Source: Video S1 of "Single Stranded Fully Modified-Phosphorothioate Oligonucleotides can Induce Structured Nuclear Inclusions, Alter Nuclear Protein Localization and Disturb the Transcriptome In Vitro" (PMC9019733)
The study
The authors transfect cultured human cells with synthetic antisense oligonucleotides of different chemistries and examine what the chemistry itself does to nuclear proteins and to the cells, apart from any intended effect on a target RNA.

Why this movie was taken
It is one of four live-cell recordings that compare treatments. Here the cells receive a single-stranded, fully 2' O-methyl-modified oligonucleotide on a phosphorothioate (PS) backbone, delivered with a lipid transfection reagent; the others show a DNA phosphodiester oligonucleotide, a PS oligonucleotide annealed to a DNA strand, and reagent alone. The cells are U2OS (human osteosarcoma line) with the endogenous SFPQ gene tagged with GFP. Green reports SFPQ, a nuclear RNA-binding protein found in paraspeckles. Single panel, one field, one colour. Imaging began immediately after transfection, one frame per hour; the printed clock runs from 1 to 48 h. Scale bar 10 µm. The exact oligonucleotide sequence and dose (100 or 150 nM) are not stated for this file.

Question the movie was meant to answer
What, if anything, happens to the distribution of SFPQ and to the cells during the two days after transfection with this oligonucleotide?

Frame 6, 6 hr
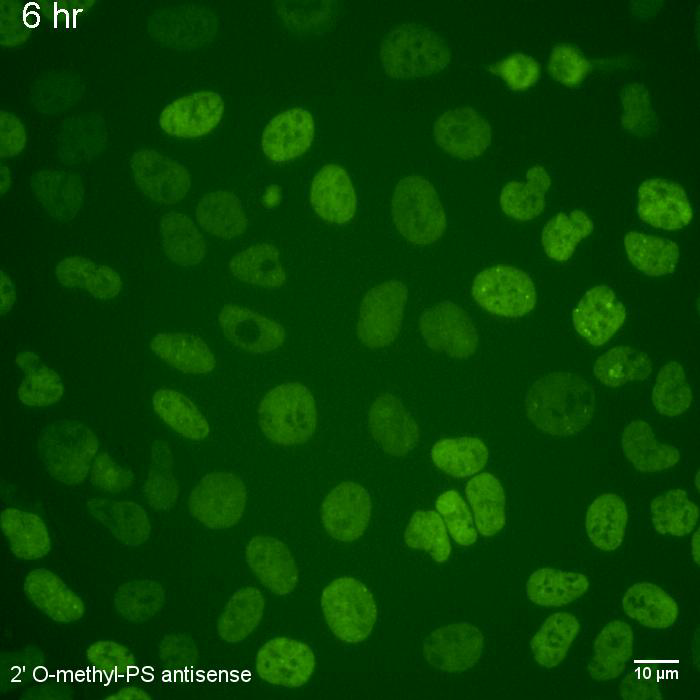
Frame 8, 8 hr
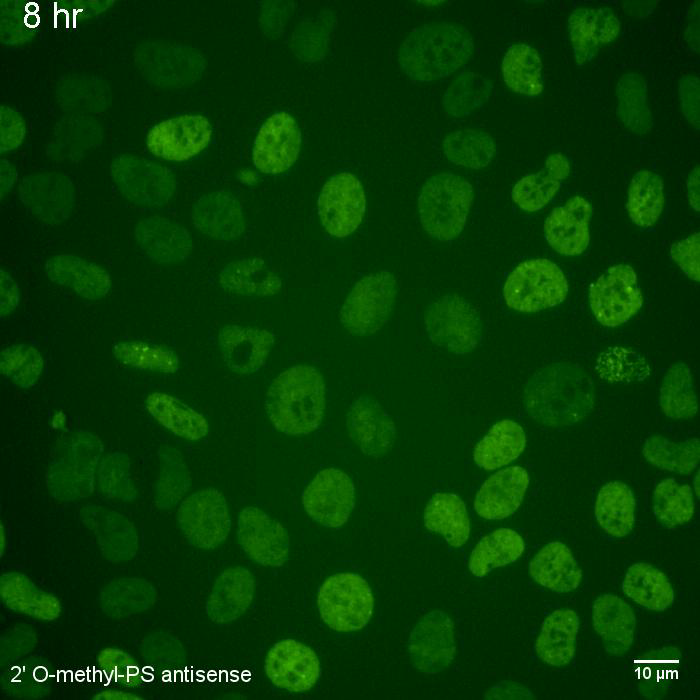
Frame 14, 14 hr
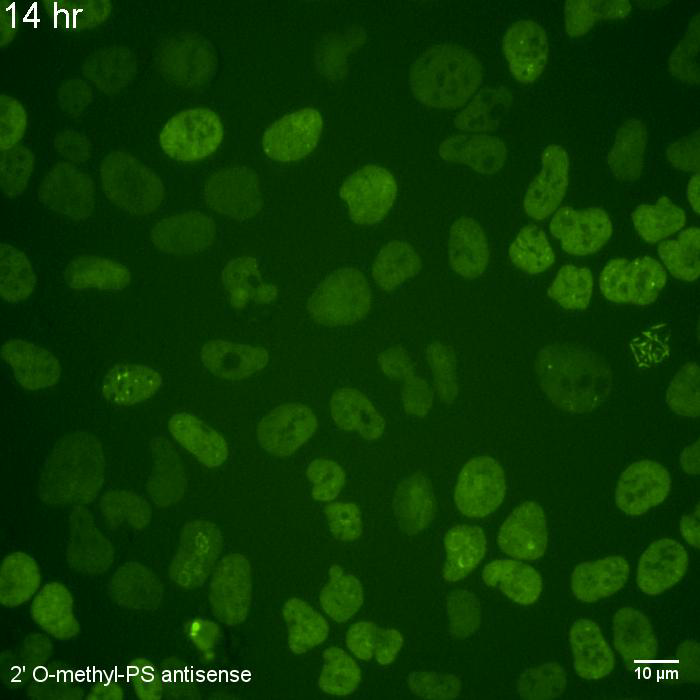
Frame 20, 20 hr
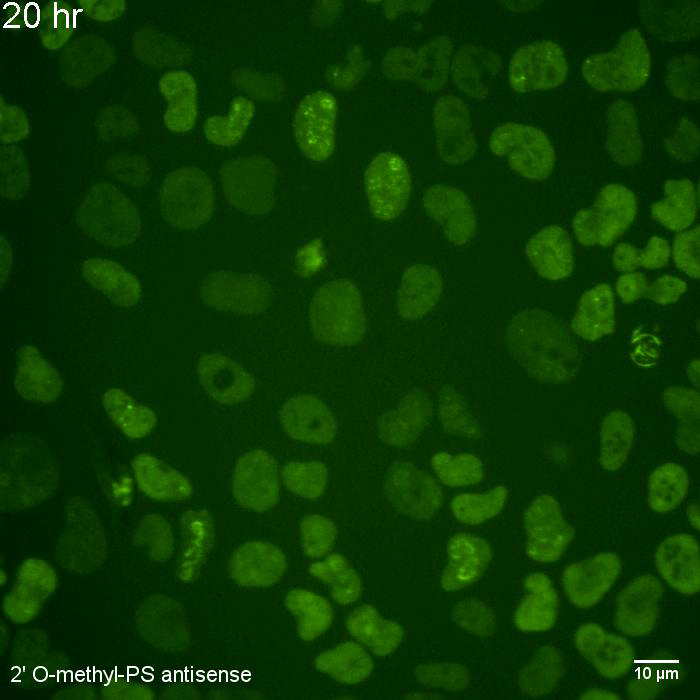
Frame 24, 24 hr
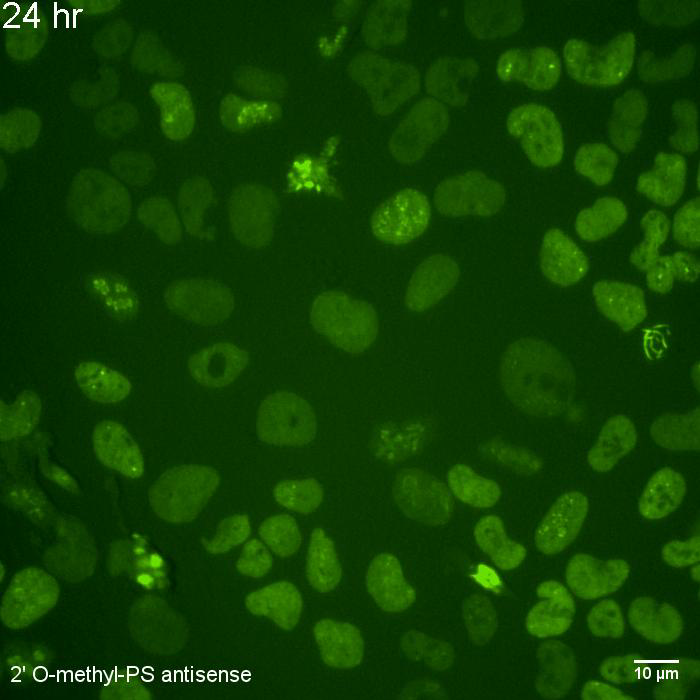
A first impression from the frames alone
SFPQ assemblies coarsen into long, curved filaments that form a cage and persist for most of a day. Seen: a clump at 6 h becomes granules at 7 h, a dense mesh of short strands at 8-10 h, fewer and longer rods at 11-14 h, then thick curved filaments at 17-25 h and an angular loop at 26-29 h. Strand number appears to fall as length and thickness rise, while the surrounding nucleoplasm stays dark. Established knowledge: SFPQ can polymerise through its coiled coils. Inference: end-to-end annealing, bundling or ripening of ordered polymer fits better than liquid-droplet fusion, which should give spheres. The curvature suggests filaments stiff enough to bend against the nuclear boundary. The persistence contrasts with rapid collapse in later converters.

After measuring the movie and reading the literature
Nuclear protein strands become a curved cage
In one cell given a sulphur-modified oligonucleotide, the nuclear protein SFPQ gathers into many short strands that give way over hours to fewer, brighter, curved ones lasting most of a day, a course of events the source paper already describes and pictures.

The untested parts come first. This movie has no envelope label, no FRAP and no labelled oligonucleotide, so the cause, the mechanism of merging and the stiffness of the strands cannot be tested in it. The one measurement that might have told bundling from annealing, total strand length, rises, falls or stays flat with threshold, and I withdraw it.

What is seen is clear. One nucleus near the right margin is even at 5 h, has a clump at 6 h and granules at 7 h, fills with short strands, then rods, then a few bright arcs, and is an angular loop until 29 h, partly cut by the frame edge. Neighbouring nuclei in the same frames stay smooth. Mean strand pieces lengthen from about 1.0 to about 2.3 um and the longest from about 1.2 to 4-6 um; strand brightness doubles between 12 and 25 h, and the footprint shrinks from 108 to 42 um2. Lengthening keeps its sign at all three fixed thresholds, weakly at the lowest; the fall in number holds at two of three. GFP relative to the field drops by about 23% from 8 to 24 h, so redistribution accounts for most of the change, not for all of it.

The claim covers one cell. Of three strand-forming cells measured, this is the only one with fewer, longer strands. A lower cell in the same movie gains both number and length up to 22 h, and a cell in the annealed-duplex movie looks alike by eye but has weak trends. No cage was seen in 23 sampled frames each of the phosphodiester and reagent-only movies. Persistence does not set this cell apart: one later cell collapses within two hours, but others hold strands for 6-13 h, and the annealed-movie cell does so until 40 h.

Ordered polymer remains the best reading of the material, mostly from the paper's electron microscopy of regular striations in fibroblasts. Purified NONO/SFPQ also forms coiled-coil filaments, though flexible ones, so curvature need not mean stiff rods bent by the envelope.

The source paper reports the finding: SFPQ inclusions sequester all visible signal and then 'coalesced into a smaller number of discrete filaments'. Figure 2Ei shows this series; Figure 6A shows curved cages, compaction and caspase signal. Figure 8E and Supplementary Figure S3 also show inclusions with annealed duplexes. Left as new is a partly threshold-dependent measurement of one cell.

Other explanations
1. Shrinking nucleus presses strands together, with little true merging: about 35% as a main contributor. For: 2.5-fold smaller footprint and number falling only where faint strands are counted. Against: pieces of 4-6 um appear where pieces of about 1 um were, and rods already lengthen at 10-13 h when the footprint is 76-90 um2. Untested: three-dimensional tracing.
2. Strands trace a chromatin or envelope fold: about 12%. For: the paper says inclusions seem to lie between possible chromosome territories, and lamin B1 is lobed. Against: self-ordered striations. Untested in this movie.
3. Amorphous aggregate or liquid fusion: about 7%. Shape and the paper's electron microscopy are against it; no FRAP.
4. Artefact of focus, drift, display or compression: about 1% for the strands, since neighbours in the same frames stay smooth. Larger for the numbers, which depend on threshold.
5. Part of cell death: accounts for the fate, not the start. In the paper's 2 sister cells, mesh is present at 5 h and caspase signal at 22 h and 32 h (Fig 6A). No caspase dye in this movie.

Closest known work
PMC9019733 (the source; opened): nearest result. Same cell line, treatment class and sequence of events, in words and in Figs 2E and 6A. Left as new: only a strand measurement on 1 cell, part of it threshold-dependent.
PMC12848012 (opened): purified NONO/SFPQ forms flexible double-helical filaments 15 nm wide, with varying local curvature, held by coiled coils. Same proteins; in vitro, no phosphorothioate, no coarsening, no cells. A search of it for 'antisense' and 'phosphorothioate' returned no passage on them.
PMC11754644 (passages read): SFPQ polymerises along nucleic acids, with coiled-coil flexibility thought to allow net curvature. In vitro only.
PMC4909217 (abstract only): intermediate filaments lengthen in vitro by end-to-end annealing; an analogy only.
Shen et al. 2014 and Lee et al. 2015: known here only through citations; not opened.

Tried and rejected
- Falling total strand length as evidence for bundling: withdrawn. It held in a check (27 um at 14 h to 14-20 um), whose cut-off rises with cell brightness, but with fixed cut-offs the trend is -0.94, +0.08 or +0.92.
- Constant GFP: narrowed. A fall of about 23% relative to the field from 8 to 24 h remains.
- Coarsening as a general rule: not shown. The lower Video 1 cell goes up in number, mean and total length from 9 to 22 h; the Video 3 cell has number -0.39 / -0.42 / +0.32 and mean length +0.10 / +0.15 / +0.29.
- 'Later converters collapse rapidly': true of 1 cell looked at (top, strands at 22 h, collapsing 23-24 h), not of 2 others in Video 1 (lower cell, strands about 9-22 h; small nucleus, strands at 29-35 h). The Video 3 cell persists longer than the cage.
- A left-margin nucleus has bright foci at 8-14 h that are fewer by 16-20 h, with no cage: foci do not always become strands.
- First footprint script took in neighbouring nuclei and the next stopped with an error; neither used, except the scale-bar length.
- Automatic site count across movies also scores crowded bright nuclei in Video 2, so it says nothing about repetition.
- Bending against the envelope: not testable here.

